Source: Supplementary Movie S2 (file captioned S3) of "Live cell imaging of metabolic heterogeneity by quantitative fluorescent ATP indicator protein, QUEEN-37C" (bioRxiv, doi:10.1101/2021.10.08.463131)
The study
The authors made QUEEN-37C, a single-fluorescent-protein ratiometric sensor, to measure ATP concentration in single living mammalian cells at 37°C.

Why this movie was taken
It is part of a test of metabolic inhibitors on MDCK (dog kidney epithelial) cells stably expressing QUEEN-37C, grown at different densities. Selected fields are shown one after another, with title cards giving cells per field (the first is 120). Cells get mock medium, then oligomycin A (oliA, blocks mitochondrial ATP synthase), then oliA plus oxamate (oxa, blocks lactate dehydrogenase in glycolysis); labels mark the drugs. Colour is the 405/488 nm excitation ratio: violet-blue is low ATP, red is high (0.4 = 0 mM, 0.7 = 1.9, 1.0 = 3.2, 1.3 = 6.2 mM). Nuclei look dark because the sensor signal is weak there. Confocal; full field about 318 µm wide; frames 20 min apart; clock in minutes, top right.

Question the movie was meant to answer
How does ATP in individual cells respond to these inhibitors, and does cell density matter?

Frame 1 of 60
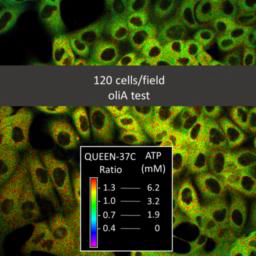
These MDCK cells, an epithelial line from dog kidney, are at rest and well supplied with ATP: across the sheet, cytoplasmic QUEEN-37C ratios sit mostly around 1.0 to 1.2, or roughly 3 to 5 mM by the scale. The cells spread against one another as an incomplete monolayer, with cell-free gaps remaining at this density of 120 cells per field. The sensor reports from the cytoplasm around each dark, weakly labelled nucleus.

ATP level reflects a balance. Mitochondrial ATP synthase and glycolysis make it, while ion pumps such as the Na⁺/K⁺-ATPase, biosynthesis and the cytoskeleton spend it. Oligomycin A blocks the synthase, which tests whether glycolysis can hold the level. Oxamate inhibits lactate dehydrogenase, which regenerates the NAD⁺ that glycolysis needs. The title card names an oliA test and the file caption an oxamate test, so which drug comes first must be read from the labels.

The cells already differ. Many broad, spread cells on one side of the field read somewhat higher than the group beside the large gap at the opposite edge. Their metabolic balance may differ, but uneven illumination, pixel noise and uneven sensor signal also limit fine comparison. Brightness itself probably follows sensor amount and focus; only the ratio reports ATP. No drug label is shown yet, so I take this as the baseline.

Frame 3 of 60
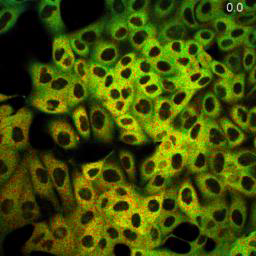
The cells have not visibly changed. The clock reads 0.0 and the same cells keep the same outlines and ratios now that the title card has cleared, so this is still the starting state and not 40 minutes of stability. It is the reference against which each cell's drug response can be judged.

The uncovered middle of the sheet shows that crowding is uneven even within one field. Small, tightly packed cells with closely spaced nuclei sit near broad, spread cells, and both hold QUEEN-37C ratios of roughly 1.0 to 1.2. Local packing therefore does not obviously set resting ATP here.

The regional difference is a gradual drift across many neighbouring cells, from about 1.0 along the whole edge that holds the large gap to about 1.2 among the broad cells on the far side. Unrelated fields in a companion movie of this study show a drift in the same direction, about half as large. Uneven 405/488 illumination therefore probably explains part of it, and only the remainder could be metabolic. Following each cell against its own baseline largely avoids the problem.

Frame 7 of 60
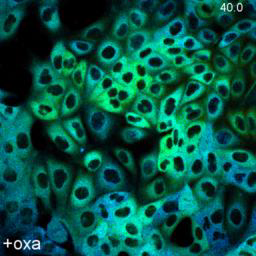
These MDCK cells have lost much of their ATP within one 20-minute step of oxamate appearing on the label. Mock medium left the ratios unchanged near 1.05 to 1.2 at 20 min, so handling does not explain the fall to about 0.6 to 0.7, roughly 1.3 to 2 mM. Oxamate comes before oliA here, so glycolysis appears to supply much of the ATP, and mitochondria do not fully compensate. Oxamate probably starves glycolysis of NAD⁺ by blocking lactate dehydrogenase. In breast cancer cells it also inhibits aspartate aminotransferase and lowers oxygen consumption [PMC2614520], so some of the loss could be mitochondrial.

The cells respond unequally. Some packed clusters in the middle hold about 0.7, while broad cells near one corner that began among the highest fall to about 0.5, among the lowest. That reversal, and sharp differences between neighbours, are hard to blame on illumination and suggest different supply or demand. Across the field, however, how closely a cell is packed explains almost none of the spread. The cells keep their sensor and remain attached, with no widespread rounding; shifts in position and gaps had already begun under mock.

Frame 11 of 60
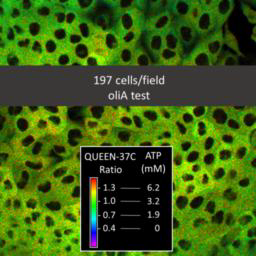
With both supplies blocked, the first field's MDCK cells ran almost out of ATP. Twenty minutes after oliA joined oxamate, QUEEN-37C ratios fell to about 0.42 to 0.48, which the scale puts below roughly 0.5 mM. ATP synthase was therefore probably sustaining much of what remained under oxamate. A continuing oxamate effect is a weaker explanation: in the study's companion time course of a 171-cell field, oxamate alone lowered the ratio within about 4 minutes and then left it nearly flat for about 20 more. The packed clusters that had held more ATP lost most of their advantage, as expected if mitochondria had been compensating unequally; the sensor's floor, near 0.4, would also compress differences. The cells stayed attached and kept their general shapes, so ATP loss had not yet caused widespread rounding or detachment.

The high ratios now belong to a different, denser population of 197 cells per field, so this is not recovery. These cells form a nearly continuous sheet at about 1.0 to 1.1, no higher than the sparser field, so crowding alone does not obviously raise resting ATP; any density effect may appear only under inhibition.

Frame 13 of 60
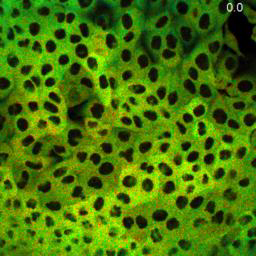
The cells have not visibly changed. This denser sheet is still at its zero-minute baseline, with every visible nucleus and cell border where it was behind the title card, so this is not evidence of ATP stability over time.

The newly uncovered middle shows a well-supplied epithelium, with most cytoplasm at QUEEN-37C ratios of about 1.0 to 1.1, slightly below the sparser field's baseline. Sharply bounded groups of brighter cells lie against dimmer, broader neighbours at nearly the same ratio, so they probably differ in sensor amount or cell height more than in ATP. The many small, mottled nuclear profiles in one crowded region may be nuclei cut near their ends by the confocal plane, as expected if cells there sit at a different height.

Ratios dip by about 0.1 along the whole edge that includes the gap, even in packed cells far from it. The first field dipped along the same edge, and so do unrelated fields in a companion movie. Uneven illumination is therefore the likely cause, and proximity to free space is not.

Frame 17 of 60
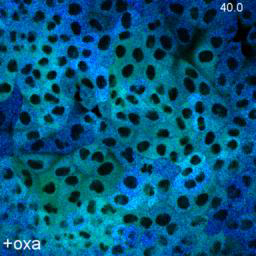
Oxamate drains this denser sheet even further than the sparser one. Mock medium left QUEEN-37C ratios near 1.0 to 1.1, but one 20-minute step under oxamate takes most cells to about 0.45 to 0.55, roughly 0.3 to 1 mM, against 0.6 to 0.7 at 120 cells per field. Handling again fails to explain the fall, and more crowding has not protected the cells, so glycolysis is probably the major supplier here.

The residual ATP is patchy. A group of broad cells retains some of the highest ratios, up to about 0.65, directly beside other broad cells at about 0.4 to 0.45, while many packed cells fall in between. How closely a cell is packed is unrelated to the ATP it keeps. Similar neighbours may be sister cells sharing a metabolic state, or may exchange metabolites through gap junctions; the movie cannot distinguish these.

The cells can still move and spread. The central gap, little changed in area under mock, shrinks by about half under oxamate as thin cell margins meet across it, and the corner gap also keeps narrowing. The remaining ATP probably still supports actin-driven spreading.

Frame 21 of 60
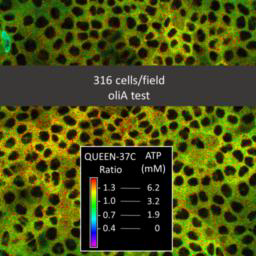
Adding oliA to oxamate took the little ATP this second field had left and erased its patchiness. Within 20 minutes, QUEEN-37C ratios converged near 0.41 to 0.46, below roughly 0.5 mM. The average fall is small because oxamate had already taken most cells to about 0.5. Broad cells that had retained the most ATP fell furthest, from about 0.65, while their lowest neighbours hardly changed, so unequal mitochondrial ATP synthesis probably created much of the earlier difference. The sensor's floor also limits what further loss could show. The sheet stayed attached, and its central gap did not clearly close further; low ATP may have limited spreading, but one interval cannot show that.

The high ratios now belong to a third population, with 316 small, tightly packed cells per field. Much of this sheet reads about 1.1 to 1.25, somewhat above the other two baselines. That could mean slightly more resting ATP, but field-to-field imaging differences remain possible. One bright cell at the edge reads only about 0.7 to 0.8 and may be stressed or damaged.

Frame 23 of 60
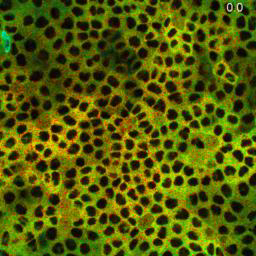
The cells have not visibly changed. The clock reads 0.0, and this third population is still at its baseline, so the match between frames says nothing about ATP stability.

The newly uncovered centre shows a closed epithelium of small MDCK cells, with nuclei separated by thin rims of cytoplasm and no obvious free space. Most of these cells read about 1.1 to 1.25, supporting a slightly higher resting ATP than in the sparser fields. However, the ratio falls gradually to about 1.0 toward some edges and corners, so uneven illumination could account for part of the spread.

One rounded cell in the centre has sensor across its whole profile and no dark nucleus. It may be in mitosis, when nuclear envelope breakdown lets cytoplasmic protein mix through the cell, or its nucleus may lie outside the confocal plane. The low-ratio cell at the edge stands out sharply from its neighbours, so illumination alone explains it poorly.

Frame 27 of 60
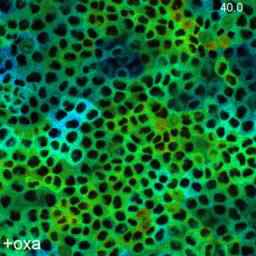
Oxamate drains this crowded epithelium less than the two sparser fields. After 20 minutes, most cells read about 0.65 to 0.9, or 1.7 to 2.8 mM, so this field keeps more ATP, although the 197-cell field had lost more than the 120-cell one. Perhaps crowded MDCK cells spend less ATP or rely more on mitochondria. A slower response is a weaker explanation, since oxamate's effect settles within about 10 minutes in a companion time course of a 382-cell field. Mock alone brought a smaller drop, to about 1.0 to 1.15, close to the other mock fields, so resting ATP is not clearly higher at this density.

The response differs by neighbourhood. Closely packed cells keep slightly more ATP on average, but packing explains little: one cluster of about ten cells falls to about 0.6 to 0.7 beside better-supplied neighbours that matched it under mock. Its sharp border suggests little metabolite sharing across that boundary and fits sister cells with a common metabolic state, though their ancestry is not visible.

A few single profiles, some rounded and without a clear nucleus, stay near 1.05 to 1.1 while their surroundings fall to about 0.85. Some may be mitotic cells, but another nucleus-free profile reads only about 0.7.

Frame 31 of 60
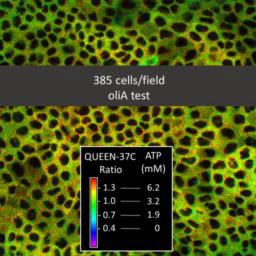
Mitochondrial ATP synthesis was probably what spared the third field under oxamate: once oliA joined, its cells fell within 20 minutes from about 0.65 to 0.9 to a nearly uniform 0.42 to 0.46, below roughly 0.5 mM. The cells that had held the most ATP fell furthest, while the low-ATP cluster dropped less and became hard to tell from its neighbours. Lower demand may still help crowded cells, but it could only delay depletion, and a 20-minute step is too coarse to show a delay. As before, the sensor's floor qualifies this. The epithelium stayed closed, with most nuclei in place.

The high ratios now belong to a fourth population, at 385 cells per field, resting mostly at about 1.05 to 1.25. That resembles the previous field before mock treatment, so its own mock value matters before linking crowding to higher resting ATP. One bright cell beside the title card reads nearer 1.0, below its neighbours.

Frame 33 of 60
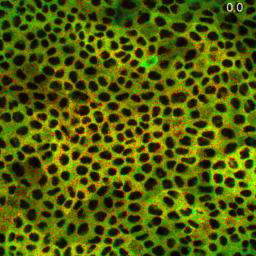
The cells have not visibly changed. The clock reads 0.0 and every nucleus visible before is in place, so this is still the fourth field's baseline and gives no measure of ATP stability.

The newly uncovered centre completes a closed, crowded epithelium, with thin cytoplasmic rims around closely spaced nuclei and no free space. Ratios are mostly about 1.1 to 1.25 in the middle and nearer 1.0 to 1.1 toward several edges and corners. The earlier fields showed a similar gradient with different cells, so uneven illumination is the likely cause, and I would not read the centre as richer in ATP.

The bright cell near 1.0 is now fully visible as a small, irregular profile without a clear dark nucleus, against neighbours near 1.2. The difference is sharply bounded, so illumination explains it poorly. It may be stressed or being extruded, as crowded MDCK sheets are known to do, but one time point cannot show extrusion.

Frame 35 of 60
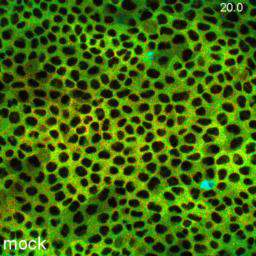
This crowded epithelium loses only a little ATP signal under mock medium: after 20 minutes most cells read about 1.0 to 1.1, down from 1.05 to 1.25. The previous field fell to a similar value, so crowding does not clearly raise resting ATP. The drop spans the sheet and could reflect medium handling or imaging drift; this mock value is the fairer reference for oxamate.

Two single cells lose far more. The irregular cell that read near 1.0 is smaller and now about 0.75, near 2 mM. A second cell, probably the dim one with an elongated nucleus whose ratio matched its neighbours' at about 1.1, is now compact and bright near 0.6 to 0.65, about 1.3 to 1.6 mM. No inhibitor is present, so both are probably failing for their own reasons; the compaction may concentrate the sensor and raise its brightness. Their neighbours keep their ATP and the sheet stays closed. Early extrusion is plausible: in other MDCK sheets, crowded cells lose ATP before they shrink and are extruded [PMC12571905]. Neither cell has visibly left.

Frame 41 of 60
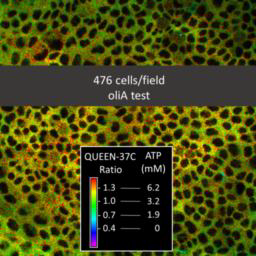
The fourth field's crowded MDCK cells kept a good part of their ATP under oxamate until oliA removed mitochondrial ATP synthesis. At 40 min most read about 0.7 to 1.0, with a midpoint near 0.8, roughly 2.3 mM. That is close to the previous field's level despite the greater crowding. One neighbourhood stayed near 1.1 to 1.15, scarcely below its mock value, while clusters elsewhere fell to about 0.6 to 0.75. Within this sheet, closely packed cells lost less on average, more clearly than in the earlier fields, but cells at similar packing still differ sharply. By 60 min, with both drugs, nearly all read about 0.45; the best-supplied neighbourhood fell furthest, and a small patch within it reads lowest of all, so its reserve probably depended on ATP synthase.

The two failing cells no longer appeared as compact profiles by 40 min, and the sheet stayed closed where they had been. This supports extrusion, though lysis or loss of focus is possible.

The high ratios now belong to a fifth population, at 476 cells per field, resting mostly near 1.1 to 1.25; its mock value is needed before calling this higher resting ATP.

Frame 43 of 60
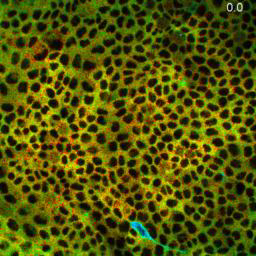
The cells have not visibly changed. The clock reads 0.0 and every nucleus visible beside the title card is in place, so this is still the fifth field's baseline and says nothing about ATP stability.

The newly uncovered centre completes the most crowded epithelium so far, with small nuclei almost touching across thin cytoplasmic rims and no free space. Most cells read about 1.1 to 1.25, falling toward 1.0 at several edges, a gradient shared with earlier fields that illumination could again explain.

One cell is clearly different before any inhibitor: its body reads only about 0.5 to 0.65, roughly 0.7 to 1.7 mM, against well-supplied neighbours. It is bright and elongated, with a thin process running some 40 to 50 µm between or over other cells. It may be failing and being squeezed out, but that long process is unlike the compact failing cells of the fourth field, so a viable cell with different metabolism is also possible. The ratio appears higher along the process, though overlapping neighbours could raise it there.

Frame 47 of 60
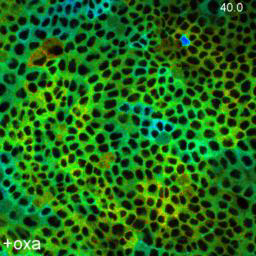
This most crowded epithelium keeps much of its ATP under oxamate. Mock alone lowered most cells to about 1.0 to 1.1, matching earlier mock fields, so higher resting ATP with crowding again lacks support. Twenty minutes of oxamate then left most at about 0.8 to 1.0, which fits the crowding trend and probably reflects mitochondrial compensation or lower demand.

Cells still diverge in patches. Several packed clusters fall to about 0.6 to 0.75, while two broad cells with large nuclei hold near 1.1, sharply bounded from poorer neighbours. Packing therefore does not set each cell's response.

The elongated low-ATP cell largely disappeared under mock, leaving a short streak; it may have been extruded or left focus. Another cell is now compact and bright near 0.5 among neighbours near 1.0, so it is probably failing individually. A rounded cell without a visible nucleus under mock is replaced by two smaller adjacent profiles, possibly a division, though I cannot confirm it.

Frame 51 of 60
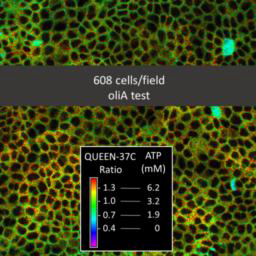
Blocking ATP synthase on top of lactate dehydrogenase emptied even this crowded field. Within 20 minutes, cells that had mostly held 0.8 to 1.0 under oxamate converged near 0.46, roughly 0.4 mM. The two broad cells that had kept about 1.1 became hard to tell from their neighbours, while the poorer clusters had less to lose, so mitochondria probably supported the reserve here as in the other fields. Crowding therefore goes with tolerance of oxamate, but not of the double block. The sheet stayed closed. The compact failing cell still reads lowest, now at or below 0.4, the bottom of the sensor's range. It remains brighter than its neighbours, so it has kept its sensor and has not obviously lysed or left the focal plane.

A sixth population, at 608 cells per field, now shows its baseline, mostly about 1.05 to 1.25, with thinner cytoplasmic rims between close-set nuclei. Several bright cells without clear nuclei read only about 0.65 to 0.85 before any drug. They resemble the earlier failing cells and could be crowding-related extrusions, but one time point cannot show that.

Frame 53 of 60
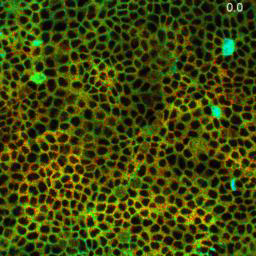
The cells have not visibly changed. The clock reads 0.0 and every nucleus seen beside the title card is in place, so this is still the sixth field's baseline and says nothing about ATP stability.

The newly uncovered centre completes a closed sheet of tightly packed MDCK cells, mostly near 1.1 to 1.25 and nearer 1.0 toward some edges, as in earlier fields. One uncovered cell is bright, compact and without a clear nucleus, like the low-ATP cells here, but reads about 0.85 to 0.9, between their 0.65 to 0.8 and its neighbours' 1.15. It may be a cell partway through losing its ATP before extrusion, or one rounding for division, and one time point cannot decide.

A few larger, rounded profiles in the lower centre carry faint, mottled sensor where a dark nucleus would be expected. They may be mitotic cells or cells cut above or below the nucleus.

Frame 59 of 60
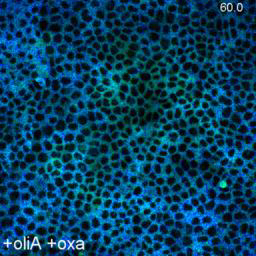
The most crowded MDCK cells barely noticed oxamate, then lost most of their ATP once oliA blocked mitochondrial ATP synthase. Mock left most ratios near 1.0 to 1.15, and 20 minutes of oxamate did not lower them, without the depleted clusters seen in sparser fields. With both drugs, ratios fell to about 0.45 to 0.55, roughly 1 mM or less, while the sheet stayed closed. This is the strongest sign that crowding favours oxamate tolerance, probably because mitochondria carry the supply; lower demand could help, and density is not isolated from culture history.

The bright cell that had read about 0.85 to 0.9 gave way under mock to ragged material and a small fragment near 0.65, which favours death or extrusion over division. Two low-ATP cells also vanished then, perhaps shed or washed away, and new compact low-ratio profiles appeared under mock and oxamate. One of them still reads about 0.6 to 0.65 with both drugs, scarcely below its oxamate value of 0.7 and now above its neighbours. A cell that does not follow the drugs may be dead or dying, with a ratio that no longer reports ATP reliably.

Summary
MDCK cells make ATP by mitochondrial synthesis and glycolysis while pumps, biosynthesis and actin spend it. The movie follows six different fields (120, 197, 316, 385, 476 and 608 cells), each on its own 0 to 60 min clock, so high ratios after each title card are new cells, not recovery.

At 0 min, cytoplasmic ratios were mostly 1.0 to 1.25 (about 3 to 5.5 mM). Under mock (20 min) every field averaged close to 1.1. Oxamate, the only drug labelled at 40 min, lowered ATP unequally. Field averages were about 0.66, 0.50, 0.79, 0.82, 0.92 and 1.12 in order of density, so the 608-cell field lost nothing measurable. With oliA added (60 min), all fields converged near 0.42 to 0.55, below 0.5 mM in most and up to about 1 mM at 608 cells, and the sheets stayed attached. Mitochondria probably supplied what oxamate spared. This is the oxamate test, despite the "oliA test" cards: the companion Movie S2 is the one in which oliA comes first.

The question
The movie answers partly. Single cells clearly differ in their response to oxamate, while the double block removes ATP almost everywhere (frames 11, 21, 31, 41, 51, 59). Density matters for oxamate tolerance: the loss is large in sparse fields (frames 7, 17), smaller in crowded ones (27, 37, 47) and absent at 608 cells (57). The order is not strict, since 197 cells lost more than 120. Mock values give no sign that density sets resting ATP. Within fields, close packing goes weakly with retained ATP in the crowded sheets and not at all in the two sparsest.

OliA alone never appears here. In Movie S2 it lowers ATP only a little in sparse fields but takes clusters in dense fields (about 400 cells and more) down to about 0.5 to 0.75. Together these fit a shift from glycolytic toward mitochondrial supply as cells crowd, more than lower demand alone.

Several limits remain. There is one selected field per density, with 20-minute steps and a sensor floor near 0.4. A drift of about 0.1 in ratio across the field recurs with different cells, so it is probably optical. No oxamate-only control reaches 60 min, although in the companion time course oxamate's effect settles within about 10 minutes and then holds. Oxamate can also inhibit aspartate aminotransferase and lower respiration [PMC2614520], so its effect may not be purely glycolytic.

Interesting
1. Under oxamate, neighbouring cells fall as sharply bounded clusters (frames 17, 27, 37). Sister cells may inherit a metabolic state, with little metabolite sharing across the border. The patches are clear; ancestry is a guess. Lineage tracing before oxamate, plus gap-junction blockers and dye transfer, would test it.

2. Single cells have low ATP before any inhibitor, and some compact or disappear within 20 to 40 min while the sheet stays closed (frames 31 to 37, 43 to 47, 53 to 57). One cell was partly low, 0.85 to 0.9, before it broke up. This fits other MDCK work in which low-ATP cells are selected for extrusion [PMC12571905]. I am moderately confident that they leave or die; the order is uncertain. Minute-scale z-stacks with caspase and membrane-integrity reporters would settle it.

3. The sheets stay closed at about 1 mM ATP or less, although one central gap that had halved in area under oxamate did not clearly close further (frames 15 to 19). Holding junctions may need less ATP than spreading. This is weak, from one gap and one interval. Wounding assays with graded inhibitors, actin imaging and barrier measurements would test it.

